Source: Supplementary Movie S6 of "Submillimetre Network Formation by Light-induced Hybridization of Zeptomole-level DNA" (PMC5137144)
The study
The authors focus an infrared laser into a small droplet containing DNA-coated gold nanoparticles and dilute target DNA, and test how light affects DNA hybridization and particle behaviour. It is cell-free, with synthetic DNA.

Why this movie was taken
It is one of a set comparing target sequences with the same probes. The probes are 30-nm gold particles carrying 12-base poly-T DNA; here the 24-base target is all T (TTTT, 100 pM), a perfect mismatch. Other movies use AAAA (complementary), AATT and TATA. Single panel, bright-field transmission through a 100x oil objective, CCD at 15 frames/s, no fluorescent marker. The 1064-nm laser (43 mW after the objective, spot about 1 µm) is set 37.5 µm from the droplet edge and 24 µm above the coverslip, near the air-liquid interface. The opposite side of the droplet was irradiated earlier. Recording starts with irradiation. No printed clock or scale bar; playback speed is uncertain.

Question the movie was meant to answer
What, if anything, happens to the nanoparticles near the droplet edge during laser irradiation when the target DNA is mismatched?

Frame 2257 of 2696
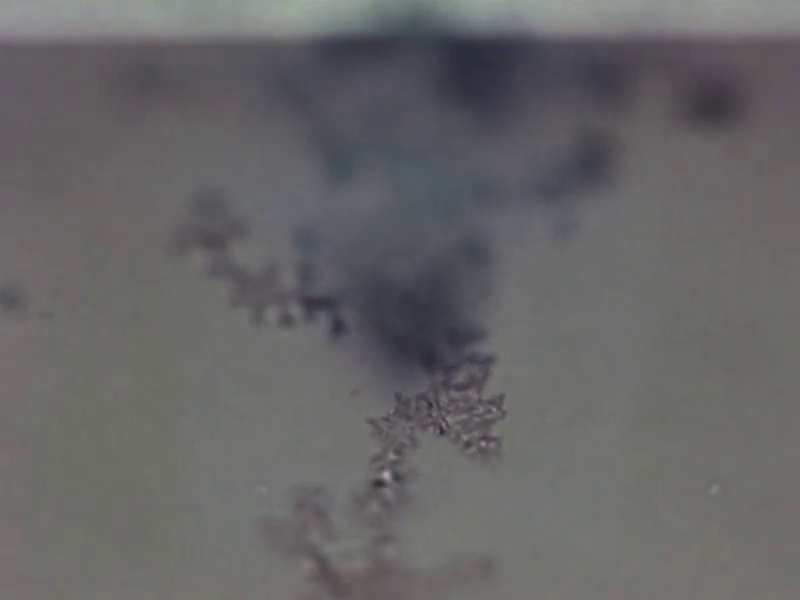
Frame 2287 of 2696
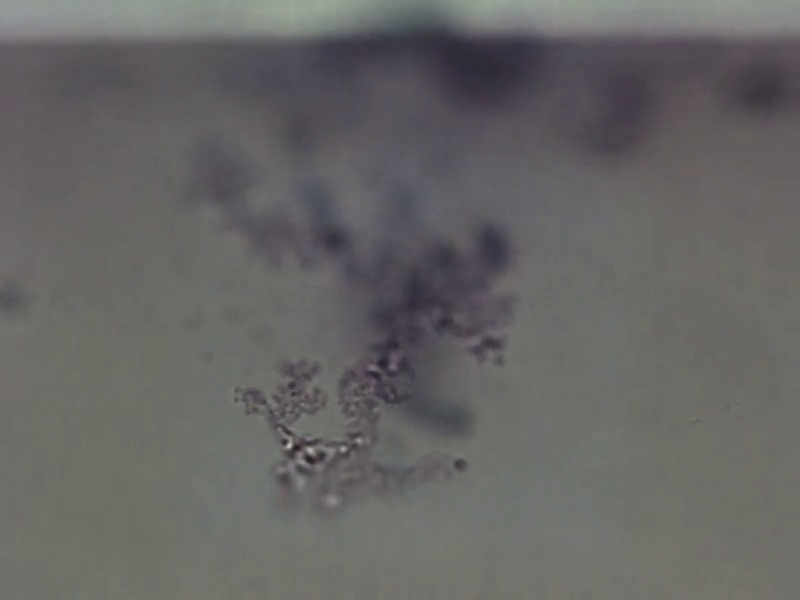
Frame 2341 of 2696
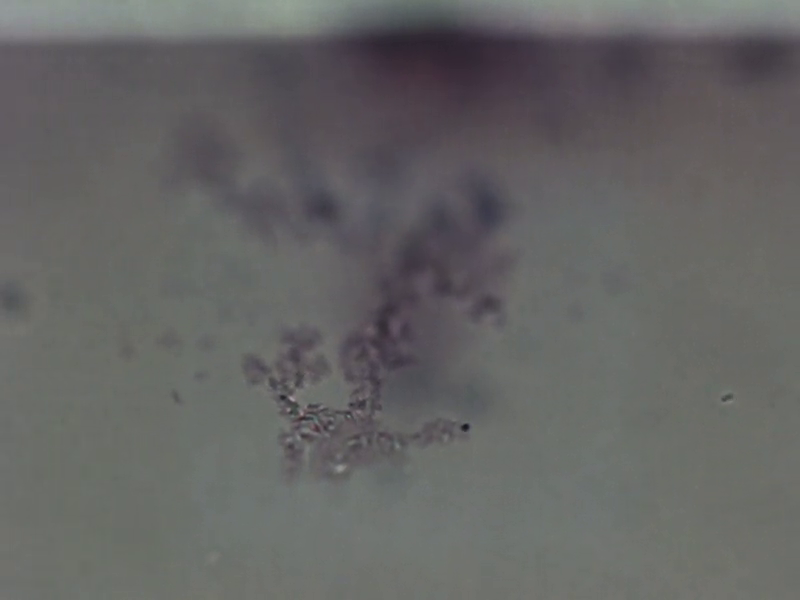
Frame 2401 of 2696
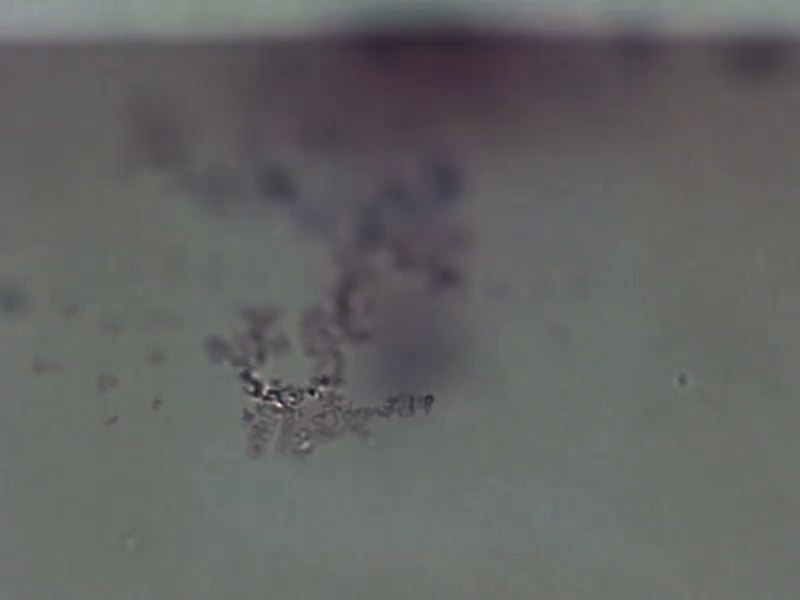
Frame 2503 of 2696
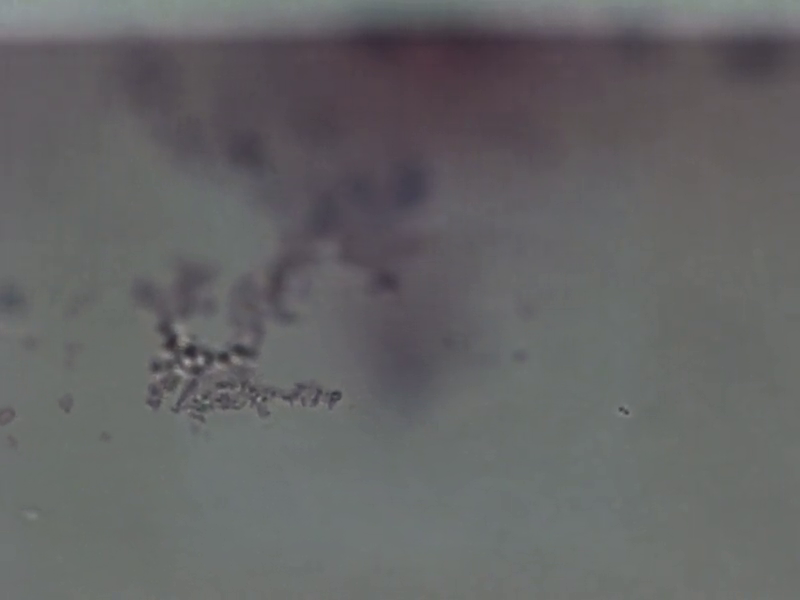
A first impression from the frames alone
A ramified network, unlike the compact focal bodies, arrives preassembled and appears built from micrometre-scale beads. Seen: the network enters already branched and keeps its shape while drifting and swinging. Its sharp rear shows bead-like subunits, including a straight beaded arm, whereas bodies made at the focus are compact and rounded. Established: sticky collisions between clusters give open, branched aggregates. Inference: it may be hierarchical, with particles first forming clumps like the sharp ones at frame 1897 and clumps then linking elsewhere, perhaps in the outflow or at the earlier irradiation site. That would be durable mismatched assembly and carry-over between irradiations of the same droplet.

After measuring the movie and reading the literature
Ready-made branched flake drifts into mismatch control
In the one mismatched-DNA control movie, a thin, stiff, branched flake tens of micrometres long drifts in from outside the view late in the laser exposure and keeps its shape to the end; the movie cannot show where it formed, what it is made of, or that it is built from beads.

The mismatched-DNA movie is a negative control, so a large branched object in it needs explaining. There is one such object, in one of one mismatch movies and none of three others. First the limits: the droplet interior and the first irradiation site were not filmed, and there is no spectrum, electron microscopy or second mismatch droplet. Origin and composition are therefore untested.

What is seen: the bottom of the field is empty until frame 2201, and a branched structure enters there between 2206 and 2216. No branch is seen growing. From 2281 to 2681 four of five landmark distances stay within about 6%, and one lengthens by 7.5%. It is nearly rigid.

The micrometre beads are not supported. The clearest bead is round only out of focus and opens into a loop in focus; spacing along the arm is unstable. Fractal slope matches the AAAA rim and does not help.

Colour helps only in part. The network is pinker (red/green 0.67-0.79) than the late laser-on focal mass (1.09-1.18). But an early focal clump is 0.76 and laser-off residue 0.76-0.87, so colour does not show that it formed elsewhere.

Motion is more telling. Drift falls from about 30 to 2 px per five frames after frame 2271. The other three movies break up 427 frames before their ends; that offset gives 2269 here, 151 s, fitting the stated 2.5-minute irradiation. Brightness above the edge fell slightly earlier, so the date is approximate. Transport by laser-driven flow is an inference. A surface position is also inferred: sharp focus stays at similar rows during entry but shifts later.

AAAA, AATT and TATA grow dark rims in place that blur after laser-off, by eye. An AATT fragment also persists, so durability is not unique. TATA alone starts with a ragged reddish film, redder than this network.

The paper prints the network in Fig. 3b at 150 s, while its text says the mismatch network did not grow. Literally that stands: it arrived. Sequence-independent light-induced assembly was already reported by the same group (PMC11877512). What is left is that this single object was imported.

I favour a pre-existing raft or flake (50%); debris (20%), carry-over (15%) and returned ejecta (10%) remain. The practical lesson is small: that control panel should not be scored as local assembly.

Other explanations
(1) Aggregate made by the first irradiation on the opposite side and carried over: about 15%. For: Methods gives an earlier irradiation; network colour overlaps laser-off focal residue and an early focal clump. Against: the distance across the droplet is large (inference). That site was never filmed.
(2) Material ejected from this focus, joined in return flow and brought back: about 10%. For: small ejecta recirculate in S3. Against: nothing of comparable size was seen leaving.
(3) Non-gold debris such as salt or polymer flake: about 20%. For: refractive spots, wrinkles. Not excluded without spectra or electron microscopy.
(4) Micrometre beads linked hierarchically, as the reader proposed: about 4%. Both bead tests went against it.
(5) Splice or compression artefact: about 1%; entry and motion are continuous.

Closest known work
Nearest opened besides the source: PMC11877512 (passages; same group). Same: light-induced assembly occurs with matched, mismatched or no target DNA, only fluorescence being sequence-specific. Differs: mixed micro- and nanoparticles in a microwell, assembly about the size of the irradiated area, no drifting network.
PMC5137144 (opened; source): the same object is pictured in Fig. 3b, not discussed. What is left as new: only that the object was imported ready-made and stayed stiff, in 1 movie.
Seen as search openings only, not opened: PMC5238629 (fractal aggregation of oligonucleotide-bearing gold; read refused at the call limit), PMC4048914 (light alters fractal growth of gold colloids), PMC13624651 (laser-driven migration of particles along a particle-capped droplet surface).

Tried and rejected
Fractal dimension: same for the AAAA rim. Bead spacing: no stable period. Colour boxes overlapping the focal mass (0.96-0.99): contaminated, redone; even clean, colour overlaps early and laser-off focal material. Tip tracking at 2221-2266: correlations 0.14-0.85, unused. Laser-off from the largest frame difference: works in S3-S5, not here, where network motion dominates. S3 strip outliers at 286 and 381: focal ejecta by eye. S5 outliers at 1596 and 1766: not checked. Durability contrast with the other movies is by eye, and an AATT worm-like fragment persists for at least 50 frames after its laser-off, so durability is not unique to this network.

